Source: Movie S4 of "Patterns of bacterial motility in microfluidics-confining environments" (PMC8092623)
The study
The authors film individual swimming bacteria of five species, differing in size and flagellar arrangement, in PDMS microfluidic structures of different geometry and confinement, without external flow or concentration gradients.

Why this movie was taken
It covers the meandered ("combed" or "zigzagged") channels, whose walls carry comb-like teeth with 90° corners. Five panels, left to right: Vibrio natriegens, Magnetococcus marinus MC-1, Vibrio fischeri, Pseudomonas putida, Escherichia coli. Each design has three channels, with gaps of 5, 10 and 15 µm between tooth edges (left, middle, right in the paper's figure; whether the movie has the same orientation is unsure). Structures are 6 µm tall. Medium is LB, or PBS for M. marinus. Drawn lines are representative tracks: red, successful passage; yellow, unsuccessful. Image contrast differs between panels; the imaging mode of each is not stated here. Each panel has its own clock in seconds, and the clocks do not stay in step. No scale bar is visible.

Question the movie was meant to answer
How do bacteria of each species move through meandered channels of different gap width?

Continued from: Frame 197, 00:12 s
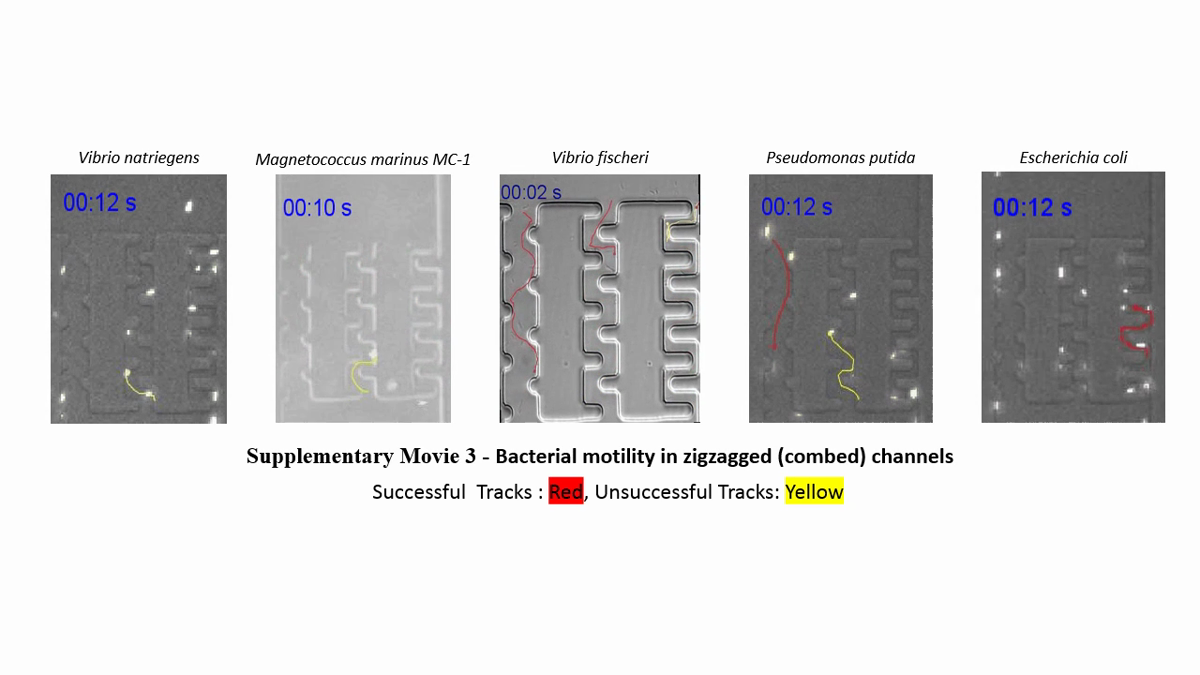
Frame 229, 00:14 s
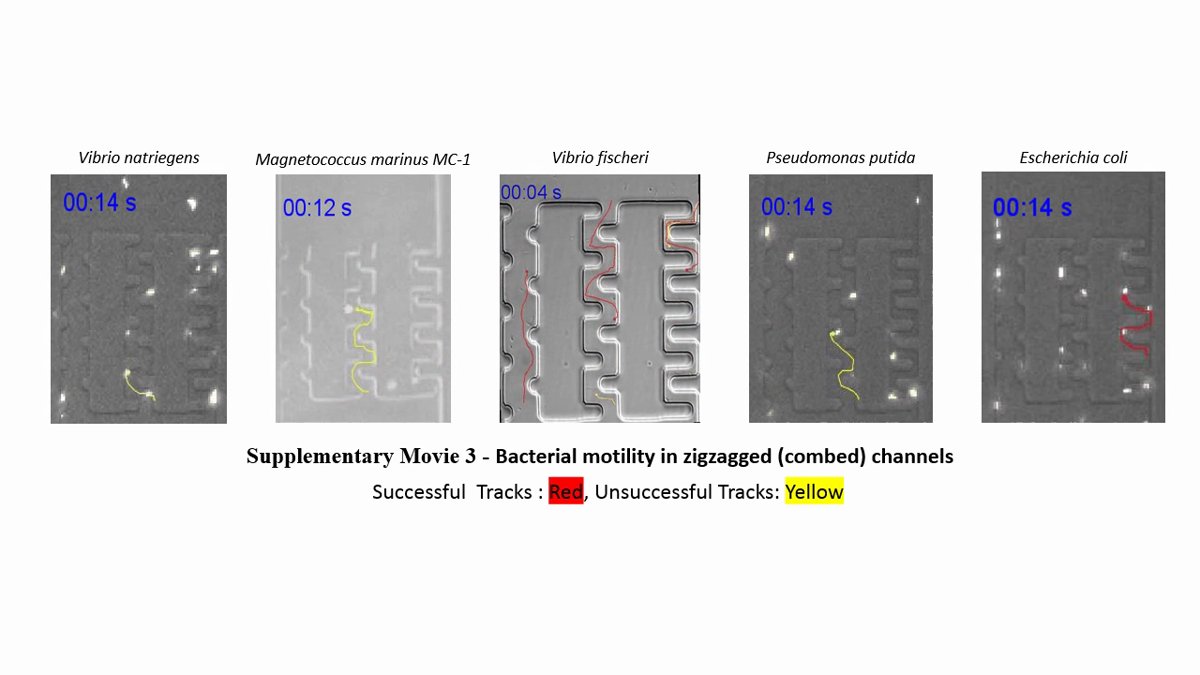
The failing M. marinus cell now seems to lose direction rather than propulsion. It weaves up past more middle-channel teeth within about a second. It then shuttles from side to side at one level for about another second, still swimming but gaining almost no height. A bend probably turns its thrust back on itself, or the cell briefly reverses; from these frames I cannot separate the two.

In P. putida, the successful cell continues to the leftmost channel's lower end, and its track is then cleared. The stalled neighbour does not move, while the failing middle cell begins to edge out of its recess after about four seconds there, so cells in the same device still split between free swimming and surface holding. The tracked E. coli cell works slowly along its next tooth to the opposite recess, consistent with continuing wall drag or repeated reorientation. The second E. coli cell follows one tooth behind on the same route and pauses at a tooth tip, which suggests the walls steer both. The tracked V. natriegens cell stays arrested. V. fischeri is still replaying earlier runs, so it adds no independent evidence.

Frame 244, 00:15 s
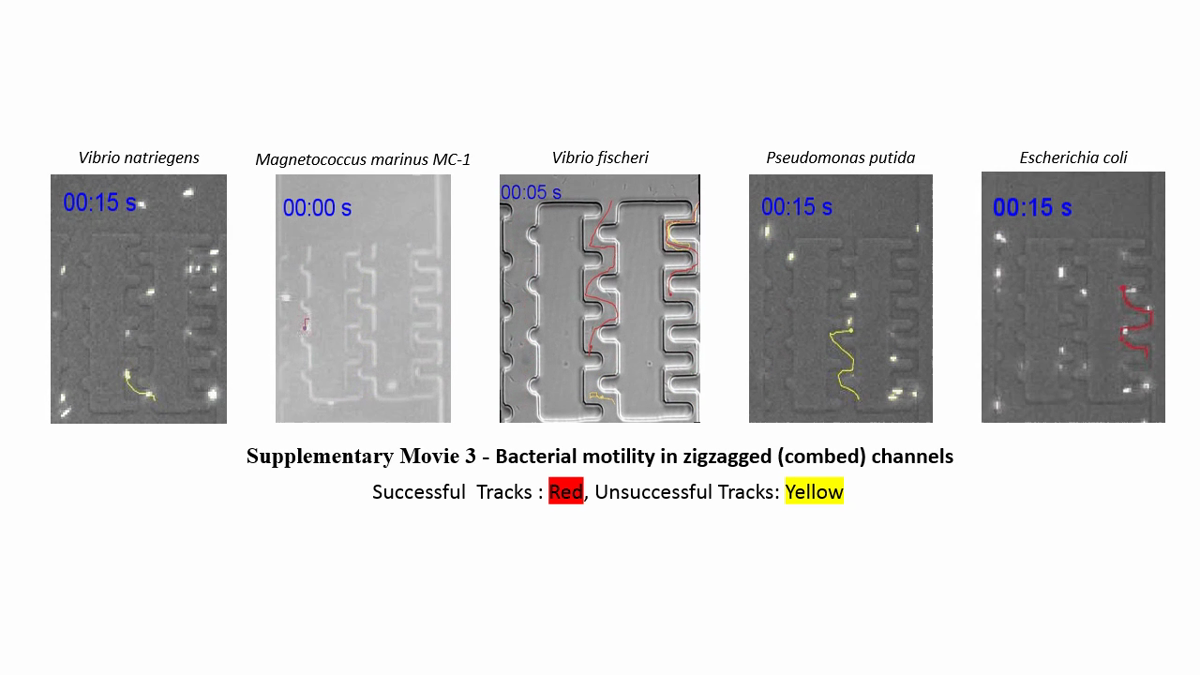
Escape from a wall can restart a stalled swimmer, and both failing runs in the middle channels show it. The shuttling M. marinus cell leaves that level, rounds another bend and reaches a tooth nearer the upper end, then cuts across toward the opposite recess. Its loss of direction was temporary and its propulsion is intact. The clip restarts with its failure still unseen, so what ends this run cannot be said.

The failing P. putida cell crosses the lumen from the recess that had held it to the opposite teeth. Wall holding was therefore reversible, perhaps released by a motor reversal or a small turn that pointed thrust away from the surface; P. putida is known to reverse sharply (PMC5711944). Its neighbour near the leftmost entrance remains stalled.

E. coli gains only a little beyond its recess, and the tracked V. natriegens cell stays arrested, probably still surface-held. M. marinus now joins V. fischeri in replaying earlier runs.

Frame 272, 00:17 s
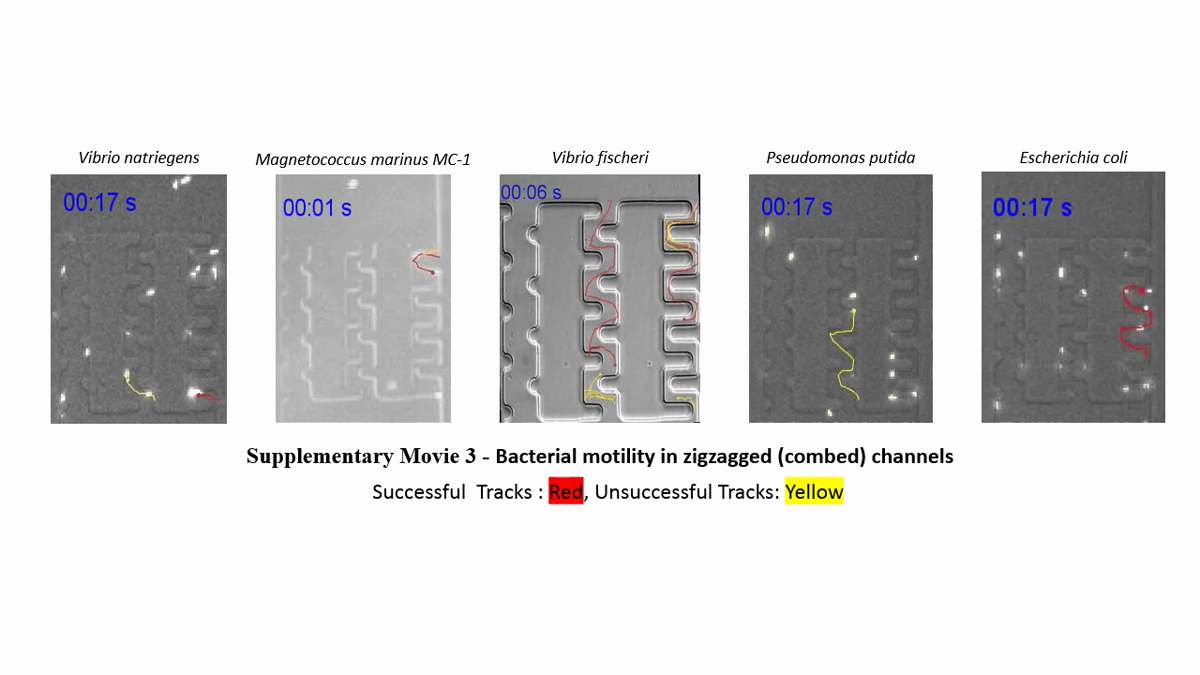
V. natriegens now has its first run marked as successful, and it begins as slow movement of a group. At the lower end of the rightmost channel, a bright cluster of at least two cells creeps together along the wall from the outer to the inner side, with the track trailing it, covering only a few body lengths in over a second. Drag from nearby surfaces and contact between the cells could both slow it. Another V. natriegens cell climbs the leftmost channel from its lower end at a steady pace, then stops against a tooth, which suggests the wall, not weak motors, limits it. The tracked failing cell remains arrested, so held and moving cells coexist in this device.

The failing P. putida cell advances along the middle teeth until it stops just short of a parked neighbour. Several P. putida cells near the lower end of the rightmost channel spread apart, so that group is not all permanently attached. The tracked E. coli cell leaves its recess and follows the next tooth to the opposite side, repeating its pattern of pause and slow crossing, and the follower crosses an earlier tooth in the same way.

M. marinus and V. fischeri are replaying earlier runs.

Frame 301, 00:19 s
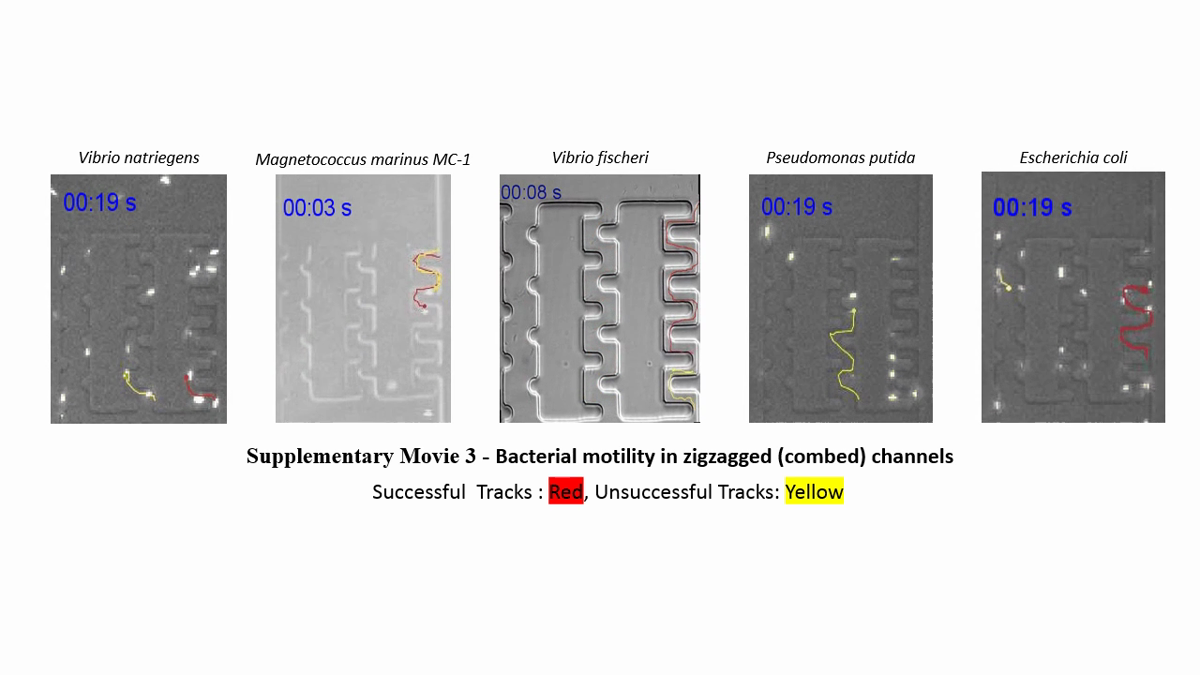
Wall-guided swimming now carries the successful V. natriegens cell into the rightmost channel. The travelling cluster reaches the inner side of the lower end and splits: one cell turns and climbs along the wall toward the first tooth, while its companion stays low and drifts back outward. The climber's thrust is probably steered along the side wall once the cell stops facing it head-on. Another V. natriegens cell swims in from the open area below. The tracked failing cell remains arrested in the middle channel.

E. coli begins a run marked as failing in the leftmost channel, where a cell leaves the upper teeth on one side and crosses the lumen to the teeth opposite, gaining little distance along the channel. Its successful cell in the rightmost channel lingers near the recess it had reached, another pause at a wall, while other cells move along the zigzag behind it. The failing P. putida run stays stopped beside its parked neighbour, so its release brought only a brief advance; wall holding or contact between the cells could explain the stop.

M. marinus and V. fischeri still replay earlier runs.

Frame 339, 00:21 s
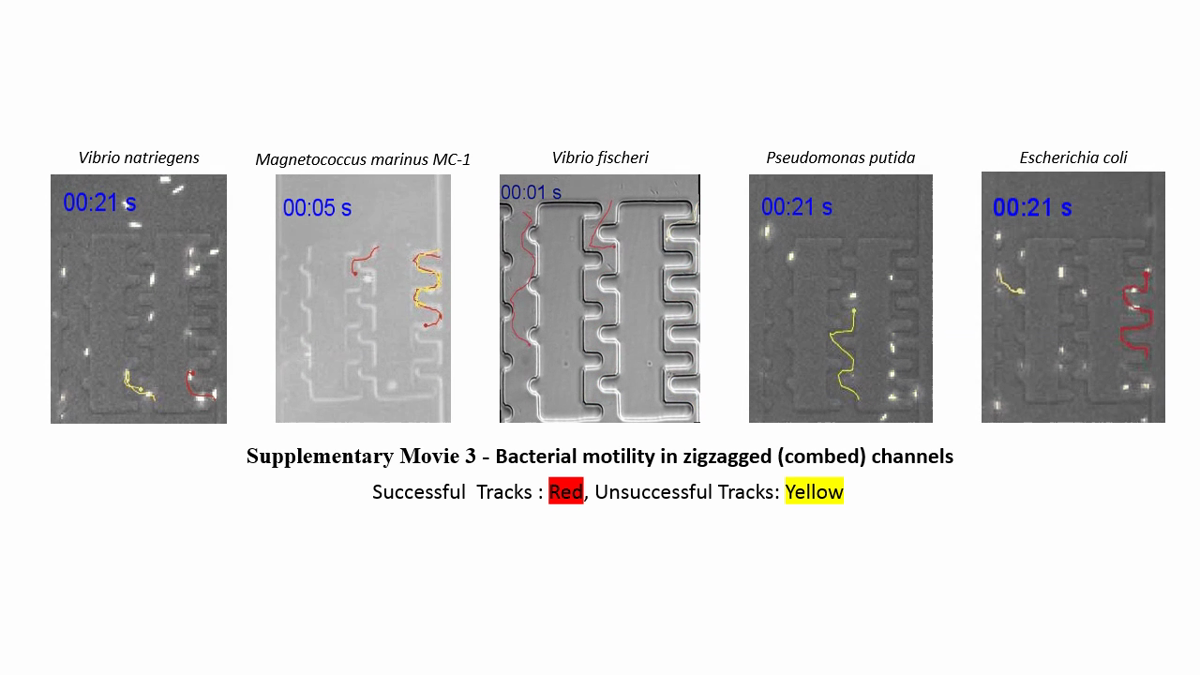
A wall hold of about twenty seconds proves reversible in V. natriegens. A cell that had not moved beside an upper tooth of the middle channel since time zero now leaves it and slides up along the side wall. A small turn or a motor reversal that swung its thrust along the wall could have freed it. Lower in the same channel, the failing track heads back toward the lower end, but no moving cell can be made out beneath it and the drawn line hides the old arrest point, so a retreat is not established. The successful V. natriegens cell gains almost nothing beyond the first tooth in the rightmost channel, probably slowed by the wall again.

The successful E. coli cell leaves its recess and moves a short way up toward the next tooth, while the failing one settles against the opposite teeth of the leftmost channel. The tracked P. putida cell stays stopped beside its neighbour, but an untracked one in the rightmost channel leaves its tooth and begins to climb. M. marinus continues its replay, and V. fischeri restarts once more.

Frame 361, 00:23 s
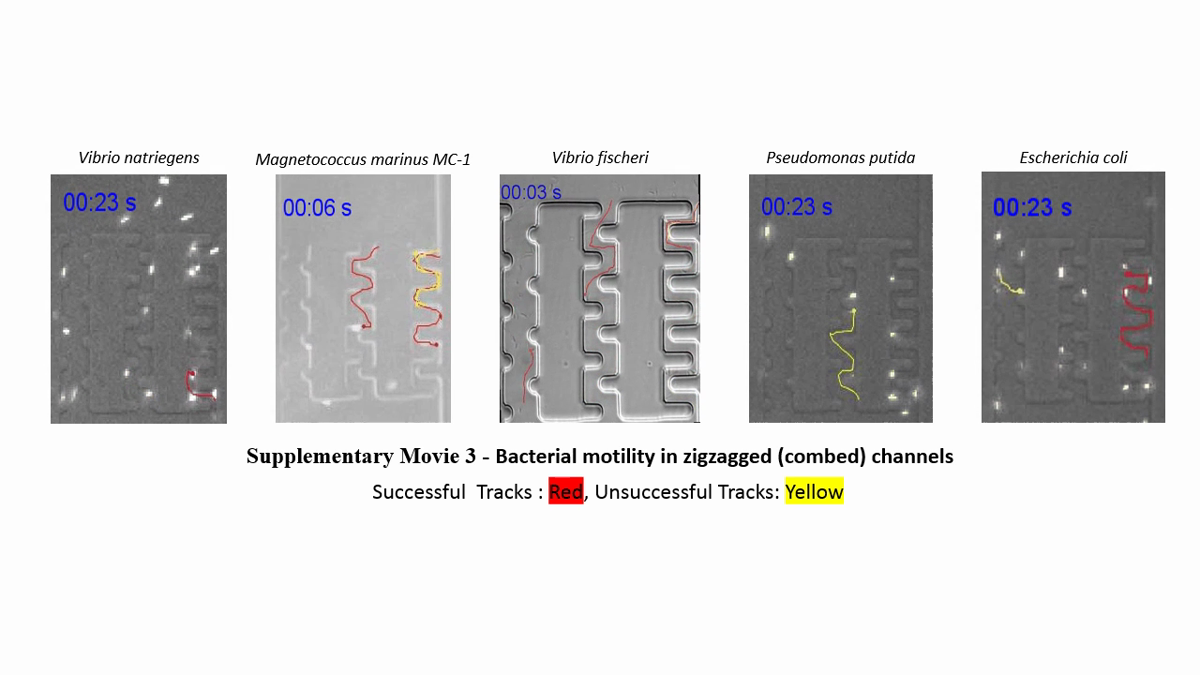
V. natriegens cells now show that a release often ends at the next wall. The failing track is cleared at the middle channel's lower end, leaving one cell exactly at the old arrest point and the parked cell below it. The arrested cell has therefore most likely stayed where it was, and the drawn retreat has no visible swimmer to match. The cell freed from the upper middle tooth slides a little farther and stops again. In the leftmost channel, the cell that had stopped against a tooth about four seconds earlier turns away, crosses obliquely to the opposite wall in under a second, and halts there. The successful cell stays at the first tooth, consistent with continued wall holding.

The successful E. coli cell leaves its side of the tooth and crosses to the opposite side, repeating its pause-and-cross pattern, while the failing one does not advance. The tracked P. putida cell also stays stopped, but an untracked one in the rightmost channel reaches the next tooth up and pauses. M. marinus and V. fischeri are replaying earlier runs.

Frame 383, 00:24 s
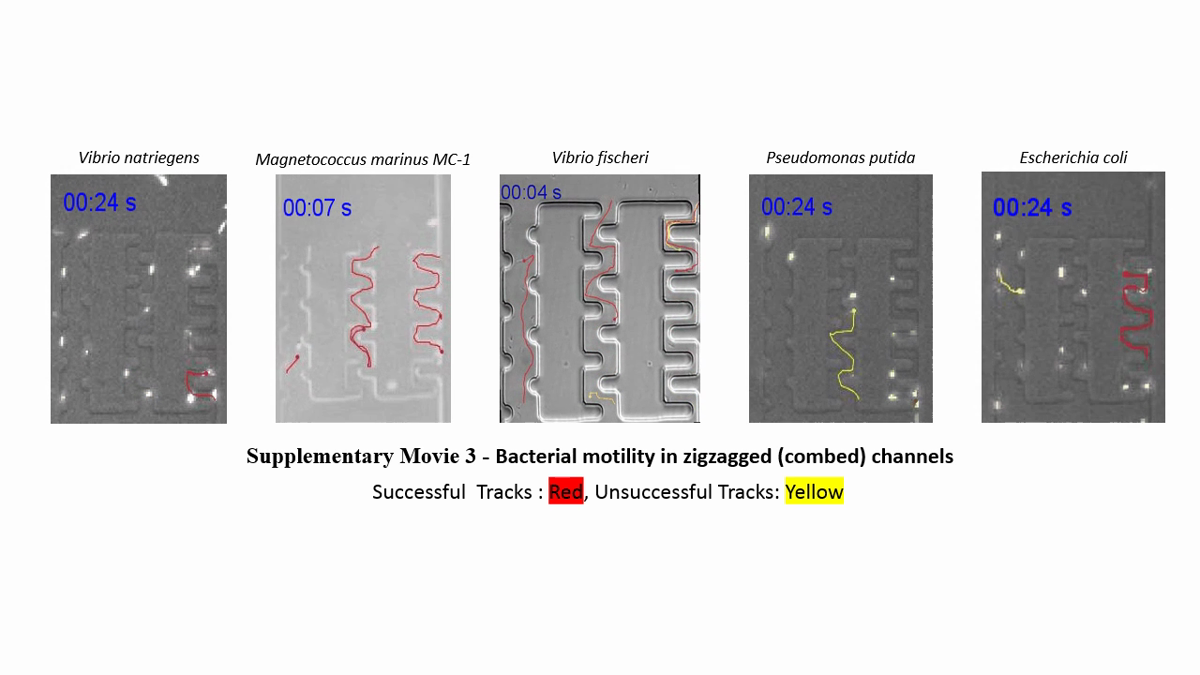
The successful V. natriegens cell breaks its hold at the first tooth of the rightmost channel and swims back across the lumen. Its track hooks into a U as it creeps along the tooth toward the opposite side. Release was probably a small turn or motor reversal that pointed thrust along the wall instead of into it, leaving enough drag to keep the cell slow. In the leftmost channel, another cell climbs from the lower end and stops against the same tooth that had held an earlier climber, while that earlier cell begins to slide down the opposite wall. The same corner catching two cells points to geometry as the cause.

The successful E. coli cell gains almost nothing at its tooth, the failing one stays put, and the tracked P. putida cell remains stopped. Another P. putida cell swims along the outer edge of the device and enters the rightmost channel from below, while the untracked one higher up crosses along a tooth.

M. marinus and V. fischeri are replaying earlier runs, including the turn of one M. marinus cell inside the middle bends.

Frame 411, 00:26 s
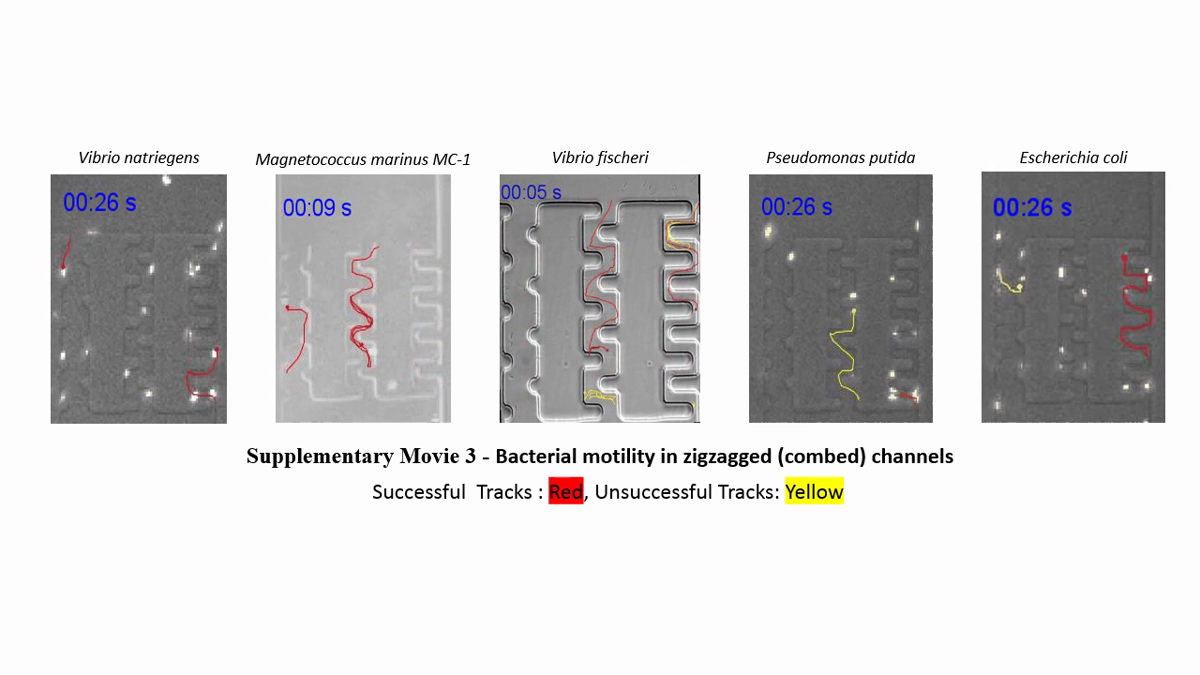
Two V. natriegens cells now make headway because the walls beside them guide rather than stop them. The successful rightmost cell completes its crossing along the first tooth, then turns up the outer side toward the next one. It probably keeps sliding along the surface, still slowly. A second successful run starts at the leftmost channel's upper end and moves down the wall until it reaches a cell parked there for many seconds. Earlier cells climbed that channel, so opposing travel again fits self-propulsion rather than flow.

The P. putida cell that had entered the rightmost channel from below makes a short crossing among its crowded neighbours, on a run marked as successful, so tight gaps and parked cells do not block a newcomer. The tracked failing cell remains stopped. E. coli's successful cell leaves its side of the tooth and creeps upward, while the failing one frees itself from the opposite teeth and starts to slide up the wall.

M. marinus and V. fischeri are still replaying earlier runs.

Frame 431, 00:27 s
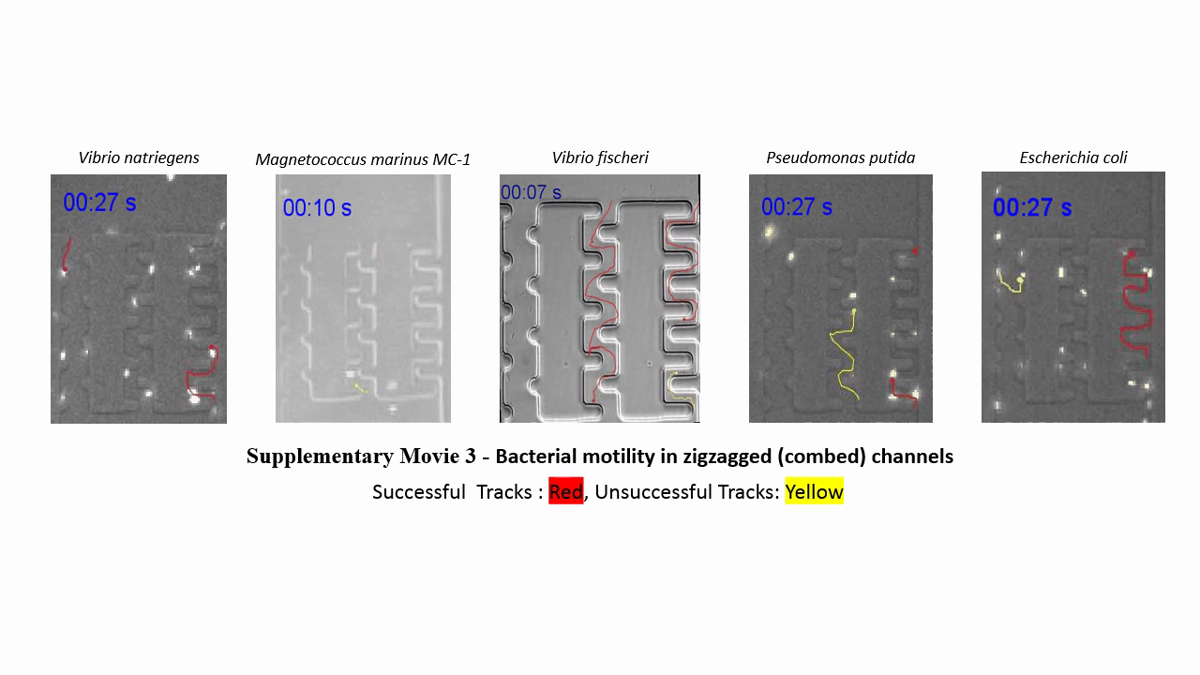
P. putida cells now enter the rightmost channel from both ends, again as expected of self-propelled cells with no flow to set a direction. The successful cell at the lower end finishes its short crossing past its crowded neighbours, then turns up along the far side. Its thrust probably now points along the wall rather than into it. A second successful run begins at the upper end: a cell swims straight in, then turns and slides along the first tooth, ahead of its drawn marker. The failing middle-channel cell stays stopped.

E. coli's successful cell passes the side of its tooth and begins turning across toward the opposite side near the upper end, still slowly. The failing cell moves up the wall among the same teeth, so it is not firmly attached.

Both successful V. natriegens cells nearly stall, one at the next tooth of the rightmost channel and the other beside the parked cell on the leftmost wall. Wall drag is a likely cause, and contact between the two cells may add to it in the leftmost channel.

M. marinus and V. fischeri are still replaying earlier runs.

